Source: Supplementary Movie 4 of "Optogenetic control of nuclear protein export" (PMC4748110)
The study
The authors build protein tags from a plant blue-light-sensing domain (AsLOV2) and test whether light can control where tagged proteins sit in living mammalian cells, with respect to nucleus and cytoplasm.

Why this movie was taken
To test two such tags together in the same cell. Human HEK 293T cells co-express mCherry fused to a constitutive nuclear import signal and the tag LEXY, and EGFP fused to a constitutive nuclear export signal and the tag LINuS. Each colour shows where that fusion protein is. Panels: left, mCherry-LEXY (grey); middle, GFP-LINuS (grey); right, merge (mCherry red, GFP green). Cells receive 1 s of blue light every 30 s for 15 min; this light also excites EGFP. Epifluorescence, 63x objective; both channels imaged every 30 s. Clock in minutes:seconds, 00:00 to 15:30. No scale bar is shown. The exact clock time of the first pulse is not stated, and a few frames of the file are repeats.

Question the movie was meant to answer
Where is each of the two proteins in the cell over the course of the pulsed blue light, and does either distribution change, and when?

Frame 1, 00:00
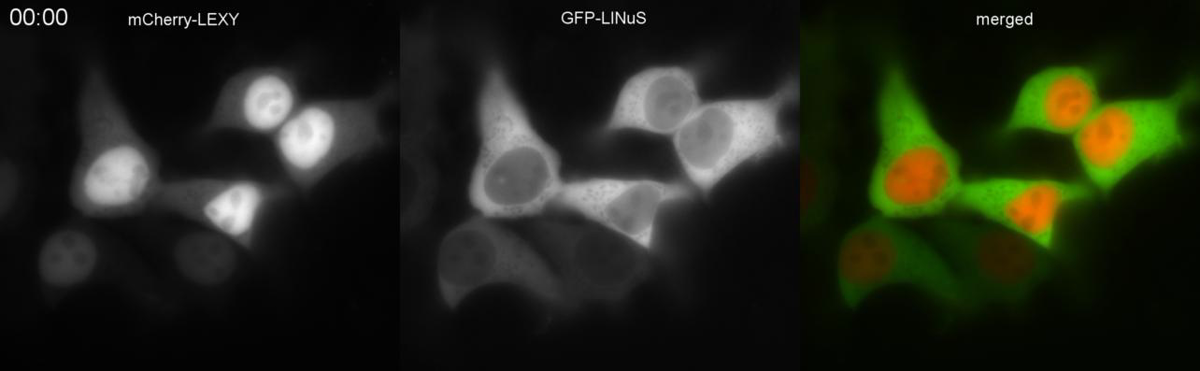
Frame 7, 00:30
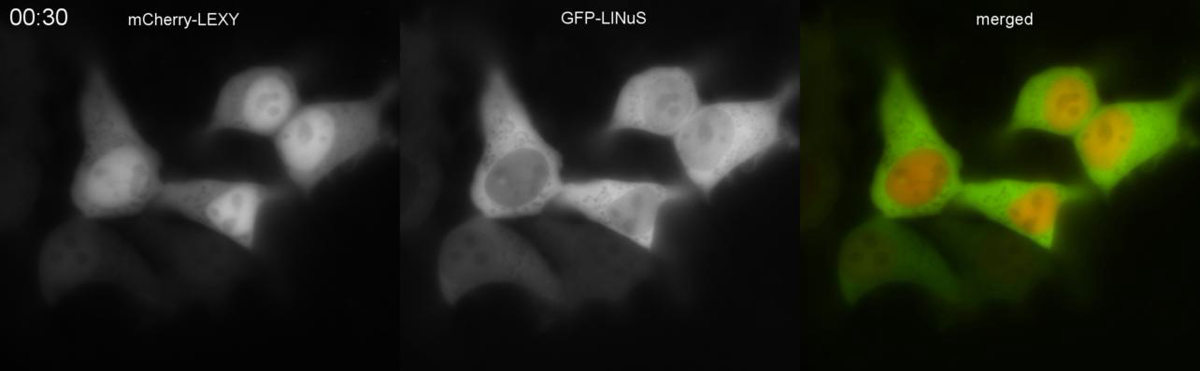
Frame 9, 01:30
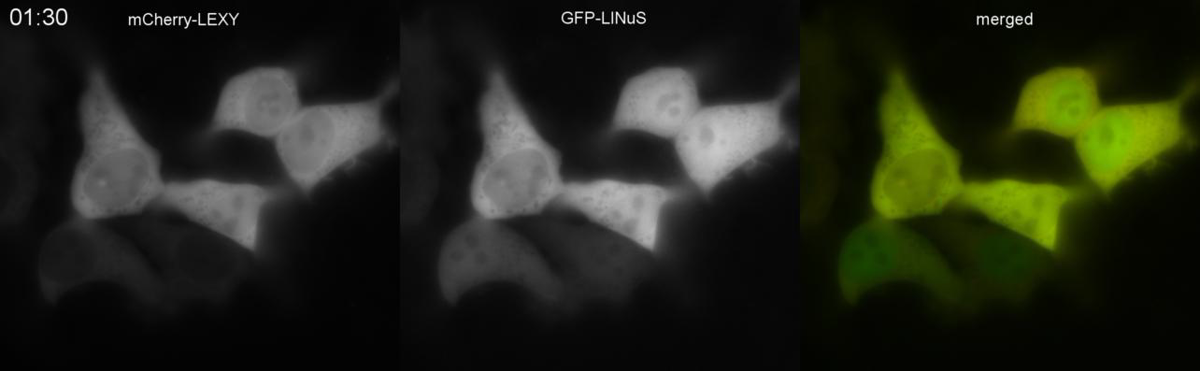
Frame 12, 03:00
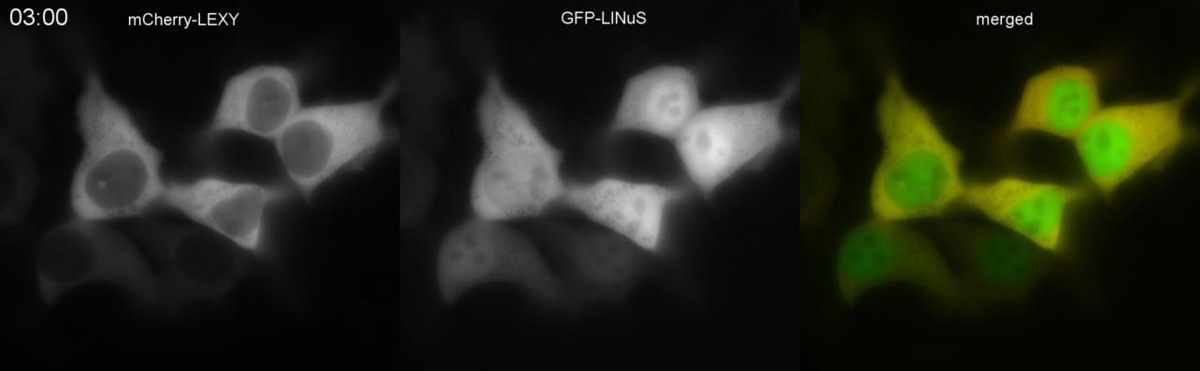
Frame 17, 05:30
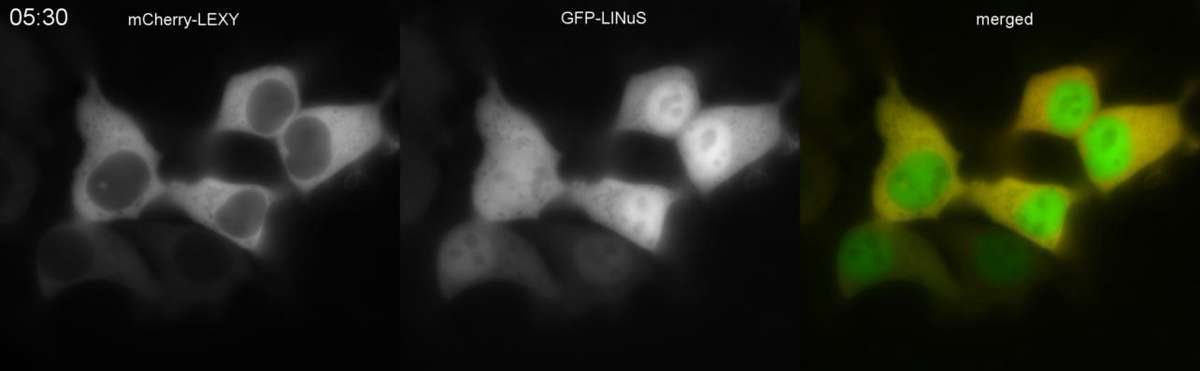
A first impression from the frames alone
Weakly expressing cells reverse their LEXY gradient before strongly expressing cells. Seen: at 00:30 the dim nuclei have lost most of their contrast while the bright nuclei are still clearly LEXY-rich. By 01:00 the dim nuclei are at or below cytoplasmic level, but the bright cells reach equality only at about 01:30 and the middle cell last. My earlier estimate was a half-change in about 0.5-0.6 min against 0.9-1.0 min, with the same order in the study's Supplementary Movie 1. Inference: illumination is shared, so a saturable step such as CRM1, RanGTP or pore capacity could slow export as cargo load rises. Haze makes up a larger share of a dim cell's signal and could distort its ratio, and only two dim cells are visible.

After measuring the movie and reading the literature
Brighter cells empty their nuclei more slowly
When blue light orders a tagged protein out of the nucleus, dim cells reached the halfway point about 1.4 to 3 times sooner than bright ones in all four movies (19 cells), which fits, but does not prove, an export machinery of limited capacity.

The deciding tests, changing CRM1, Ran, leptomycin B or light dose, cannot be made from these movies, so the cause is inferred. The observation itself holds. In the main movie 3 of 3 dim nuclei lose half their exportable mCherry-LEXY (0.59, 0.58, 0.38 min) before 4 of 4 bright ones (0.92-0.94 min); the last dim cell, at the edge, was missed by the first reader. Haze, the reader's main worry, does not explain it: subtracting modelled haze barely moves any half-time and the display is near linear.

The same order appears in 3 of 3 other movies. Movie 1 runs from about 0.86 min in dim cells to 1.66 in a bright one and repeats in a second train; three HeLa cells keep their order over 3 of 3 trains. In confocal Movie 3 the three lit cells take 160, 80 and 50 s from brightest to dimmest, with light spot and nuclear size as confounders. That makes 19 cells. Among cells of similar brightness there is no trend, and neighbours in rank sometimes swap.

Why? LINuS, in the same cells under the same light, enters at rates that overlap between classes, though dim cells are about 10% faster. LEXY's dark return is mixed: one Movie 1 bright cell is slower, while in HeLa the bright cell is faster. Uneven light and general sluggishness therefore explain little, but cell state or volume linked to transfection is not excluded. A capacity limit predicts that bright cells speed up as they empty. They do (about 0.54 to 0.93 per min in Movie 1), and one shared saturable law beats one shared first-order rate in 5 of 5 data sets. Against this, private rates fit better in 3 of 5, some dim cells also speed up, and my plateau was taken while bright cells were still falling slightly, which favours the saturable fit. A later-plateau refit was not run. I give saturable export about 65% and CRM1 as its limiting part about 40%. The paper's Fig. 2e, where tethered LEXY retains another cargo according to its level, supports CRM1 indirectly.

The paper shows population means for this experiment (Supplementary Fig. 8c) and scales each cell to itself; nothing read or viewed relates export rate to expression. Saturable transport is textbook, and nine searches found no report of it for LEXY. It is a new case of a known kind: mean half-times probably depend on how strongly the sampled cells express the tag.

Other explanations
1. Haze or display scaling (about 3%): half-times survive modelled haze removal, near-linear display, and confocal Movie 3. Slight clipping in movies 1-3 is not excluded, but the main movie has none.
2. Uneven blue light (about 5%): slow cell A adjoins fast cell E and LINuS does not follow; the order recurs in other fields. In Movie 3 alone spot placement is confounded with brightness.
3. Cell state, volume or shape correlated with transfection load (about 22%): not excluded. For it: private rates fit better in 3 of 5 data sets, LINuS is about 10% faster in dim cells, and one Movie 1 bright cell also returns slowly. Against it: HeLa return runs the other way (bright 3.61, dim 4.58 min) and LINuS shows far less spread than LEXY.
4. Saturable re-import slowing approach to plateau (about 5%): the difference is already present in the first interval, when little cargo is cytoplasmic.
5. Saturable nuclear retention: would slow dim cells, the opposite sign (inference).
6. Self-shading of light by the fluorophores: judged negligible (inference, not measured).

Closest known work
Nearest opened: PMC4748110 (the source; figures 24-26, 33). Same tag and movies; Fig. 2e shows that the amount of tethered LEXY sets how strongly export of another cargo is blocked. Left as new: export rate of soluble LEXY against its own level, cell by cell.
PMC8387026 (iLEXY in embryos; opened at keyword passages only): faster variants; passages returned hold no rate against level.
PMC4104460 (LINuS; opened at keyword passages only): import tuned by light dose; no expression-rate relation in passages returned.
PMC11574349 (LEXY on Dorsal; seen in search only).
Saturation and cargo competition in receptor-mediated transport are established background; specific earlier studies are recalled, not opened (a check did not find one). Nine searches returned no report of this relation for LEXY, in the openly licensed titles and abstracts only.

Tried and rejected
Threshold segmentation merged A and D with neighbours; replaced by hand-placed discs. A first saturable fit had a delay that could not move and is superseded by; only rank correlations and per-cell rates are kept from a check. In Movie 1 faint areas near x=361-448 (start 11-15) were discarded as halo, not nuclei, as were the merged bottom-cell mask of train 1 and a dark-return mask over cytoplasm. HeLa train 3 was timed but not fitted. Not run: later-plateau refit, nuclear-size or cell-volume correction, calibrated concentrations. Not possible here: extra CRM1, leptomycin B, light-dose series.

